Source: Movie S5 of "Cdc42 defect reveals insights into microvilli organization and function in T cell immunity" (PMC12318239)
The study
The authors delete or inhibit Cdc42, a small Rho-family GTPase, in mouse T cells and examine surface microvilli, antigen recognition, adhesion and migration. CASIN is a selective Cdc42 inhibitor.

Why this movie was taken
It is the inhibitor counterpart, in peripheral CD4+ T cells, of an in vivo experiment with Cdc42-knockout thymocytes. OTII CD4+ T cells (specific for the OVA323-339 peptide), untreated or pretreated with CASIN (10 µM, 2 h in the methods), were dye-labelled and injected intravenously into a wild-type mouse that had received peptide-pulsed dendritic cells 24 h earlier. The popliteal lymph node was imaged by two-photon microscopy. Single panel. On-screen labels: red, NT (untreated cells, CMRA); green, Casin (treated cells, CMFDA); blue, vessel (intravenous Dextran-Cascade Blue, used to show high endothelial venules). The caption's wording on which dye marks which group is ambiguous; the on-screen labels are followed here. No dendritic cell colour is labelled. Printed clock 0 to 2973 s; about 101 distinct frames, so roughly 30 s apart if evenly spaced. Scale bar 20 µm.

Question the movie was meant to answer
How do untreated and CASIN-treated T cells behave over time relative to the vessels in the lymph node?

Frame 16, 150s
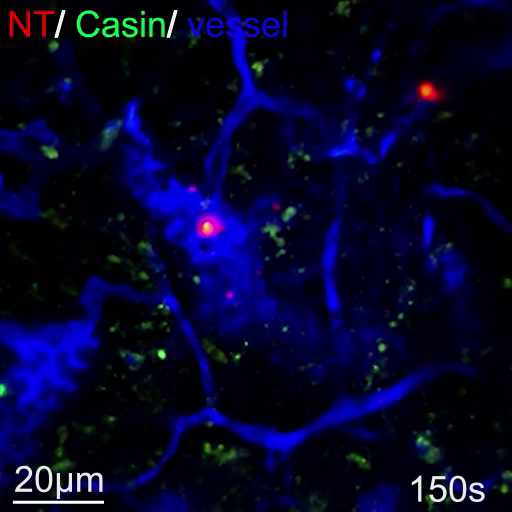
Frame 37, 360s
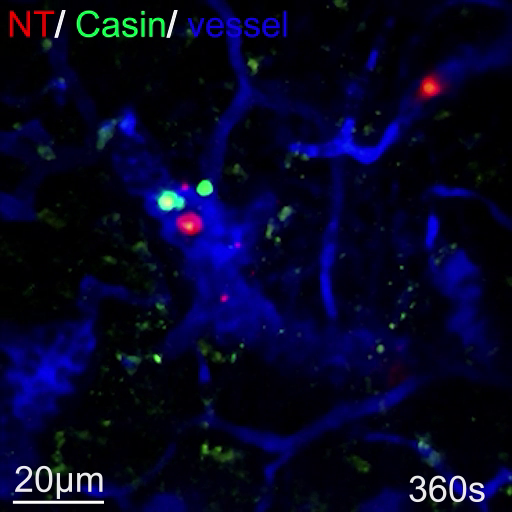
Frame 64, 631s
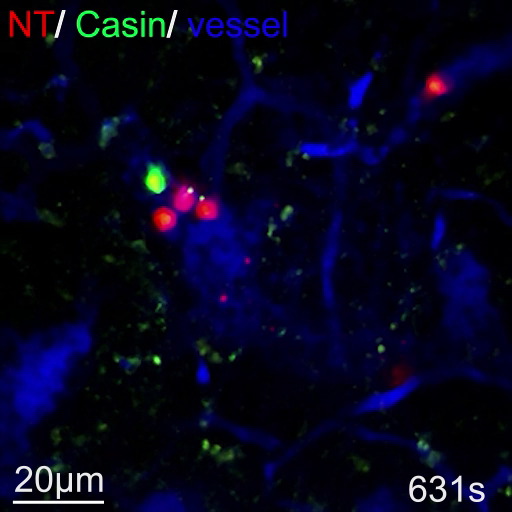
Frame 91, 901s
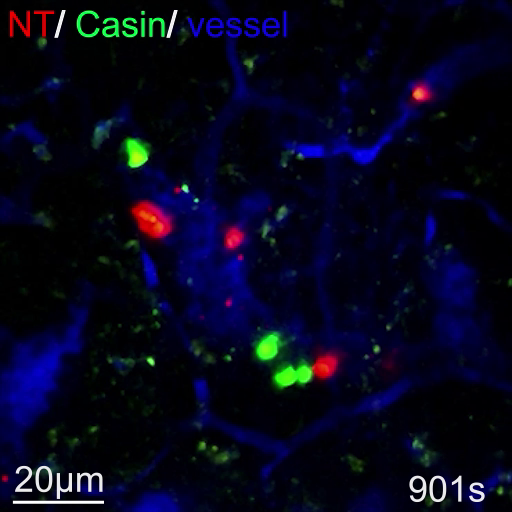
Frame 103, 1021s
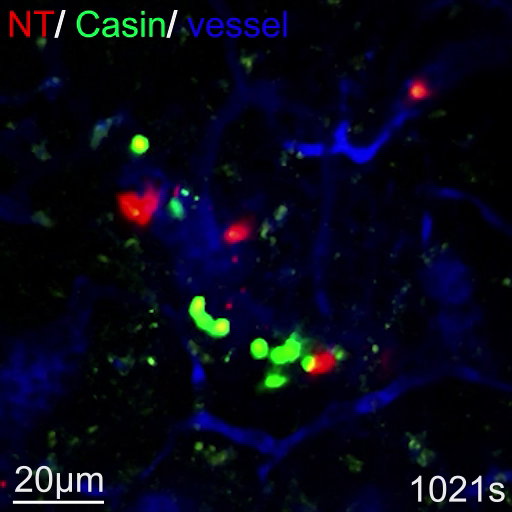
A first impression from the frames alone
Subcellular untreated-channel puncta stick in the HEV for tens of minutes, possibly T-cell fragments left on the endothelium. Seen: at 0 s no clear puncta lie in the central lumen. By 80-150 s, as the first untreated cell is held, several dots of roughly 1-1.5 µm appear in the untreated channel, overlapping dextran. One mid-vessel dot stays in nearly the same place from about 420 to 1862 s. A second holds from about 80 to 1101 s and a third near the branch mouth for many minutes. Bodies that pass through the vessel do not carry them off, so they are probably attached to the wall. A dim dot at the margin at 150-160 s may shift inward by 250-330 s, but its identity is uncertain. Known: rolling or adherent leukocytes can leave membrane tethers and particles, and T cells can shed microvillus-derived particles. Inference: these may be membrane left by untreated T cells, which would matter in a study of microvilli and Cdc42. Equivalent free treated-channel dots are harder to judge among the autofluorescent specks. Labelled debris, dye-bearing platelets or autofluorescence remain possible.

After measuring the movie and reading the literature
Tiny red dots lodge in lymph-node vessel
After dye-labelled T cells were injected, three roughly 1 µm red dots appeared in one lymph-node blood vessel and stayed for about 13 to 27 minutes, at least one after travelling several micrometres, but nothing in the movies shows whether they are T-cell pieces, injected debris or platelets.

When labelled T cells enter a lymph node they roll and stop on the wall of high endothelial venules. The first reader noticed dots, much smaller than cells, in the untreated-cell colour inside such a vessel and asked whether T cells had left pieces behind. The test that would answer this, a platelet or T-cell membrane label or a debris-only injection, does not exist in these movies, so the origin stays unknown.

The dots are real: three long-lived ones in one vessel. None is there at 0 s; the first appears at 60 s. They are purely red, unlike the mixed green-red tissue specks, so they most likely carry the injected red dye. Their apparent width, 1.1-1.4 µm, is near what the image resolves. One lasts 60-1140 s, one 240-1890 s, and one at the branch mouth is seen 150-540 s and again 690-1170 s.

One detail corrects the first reading. The long-lived mid-vessel dot was not dropped where it sits: it travelled 5.7 µm between 240 and 390 s, further than any of eight static specks moved in the same time (maximum 3.0 µm). The second dot's 2.6 µm is marginal and the third's 1.8 µm is within jitter. For two of three, no cell was seen within about 5.5 µm beforehand, but cells rolling between 30-s frames would be missed.

Several measurements cut the other way. A red body seen at 30 s was gone when the first dot appeared, and a red cell had been a few micrometres from the third dot's place. New red detections rose late, five in 1800-2400 s, as cells accumulated, although some are earlier dots found again or lie beside crowded cells. Two green dots also arrived, at 510 and 570 s, but their colour resembles tissue specks more than treated cells, so nothing can be said about Cdc42.

Movie S2 shows similar red dots, including two beside a newly arrived cell.

I favour small labelled bodies injected with the cells and caught by the venule wall (about 50%), with pieces left by T cells next (about 28%). Published tethers (about 200 nm) and T-cell microvilli particles (20-500 nm) are thinner, and these dyes fill cytosol (established knowledge), which weakens a microvillus origin without excluding it.

The paper does not mention or plot the dots; Fig. 7 and Fig. S10 count whole cells. The nearest paper opened, on shed T-cell microvilli, concerns smaller, antigen-driven particles. Searches found no report of such dots in these vessels.

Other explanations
1. Fragments or tethers left in place by rolling or adherent untreated T cells, about 28%. For: red dye colour; P1 and P3 timing above; 5 late new detections; in S2 two dots lie beside a newly arrived cell at frame 43. Against: P2 travelled and 2 of 3 appeared with no cell seen nearby, though cells rolling between frames are invisible; tethers are about 200 nm wide, T-cell microvilli particles 20-500 nm, and these dyes fill cytosol (established knowledge).
2. Fragments shed upstream and caught here: inside the leading explanation and not separable from it.
3. Platelets carrying donor dye: sub-case of the leading explanation; size fits, no marker.
4. Tips of out-of-plane cells, about 10%: against, P2 stays small for about 27 min.
5. Autofluorescence, noise or repeated frames, about 7% for the red dots: against, green 0, multi-frame tracks, absence at 0 s. For the two green dots it remains open.
Shedding selective for Cdc42-competent cells: not testable, because the green dots cannot be assigned to the CASIN dye and n is 3 against 0-2.

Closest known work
Nearest: PMC6128830 (opened by passages), same group: OTII CD4 T cells leave microvilli particles of 20-500 nm on stimulatory surfaces and dendritic cells, needing TCR signal and adhesion. Same: T-cell-derived particles left on a surface. Differs: smaller, antigen-driven, not in HEVs.
PMC8230032 (opened by passages): neutrophil rolling tethers, about 200 nm by up to 20 µm; cites blood-borne particles from rolling neutrophils (Marki 2021, not available to open). Differs: neutrophils, thin, inflamed vessels.
PMC4928115 (opened by passages): neutrophil tethers break or become slings in a flow chamber. Differs: in vitro, neutrophils.
PMC9715433 (opened by passages): imaging of T and B cells at popliteal HEVs; searched words found nothing on free puncta.
PMC10205730 (search listing only, not opened).
Left as new: only that about 1 µm red-dye dots lodge in an HEV after transfer; no paper found describing it, and its origin is unknown.

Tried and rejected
Withdrawn after checking: that CASIN-dye dots behave alike (colour does not identify the dye); that all dots creep before settling (only P2, and G1 of unknown dye, exceed the control maximum); that dot numbers do not follow cell traffic (late rise). First registration failed after about 2000 s and was replaced (scores 0.53-0.85). An automatic P2 trace locked onto tissue specks and was redone with hand-guided starts. The static-speck control has only 8 specks. S2 dim detections are candidates only.

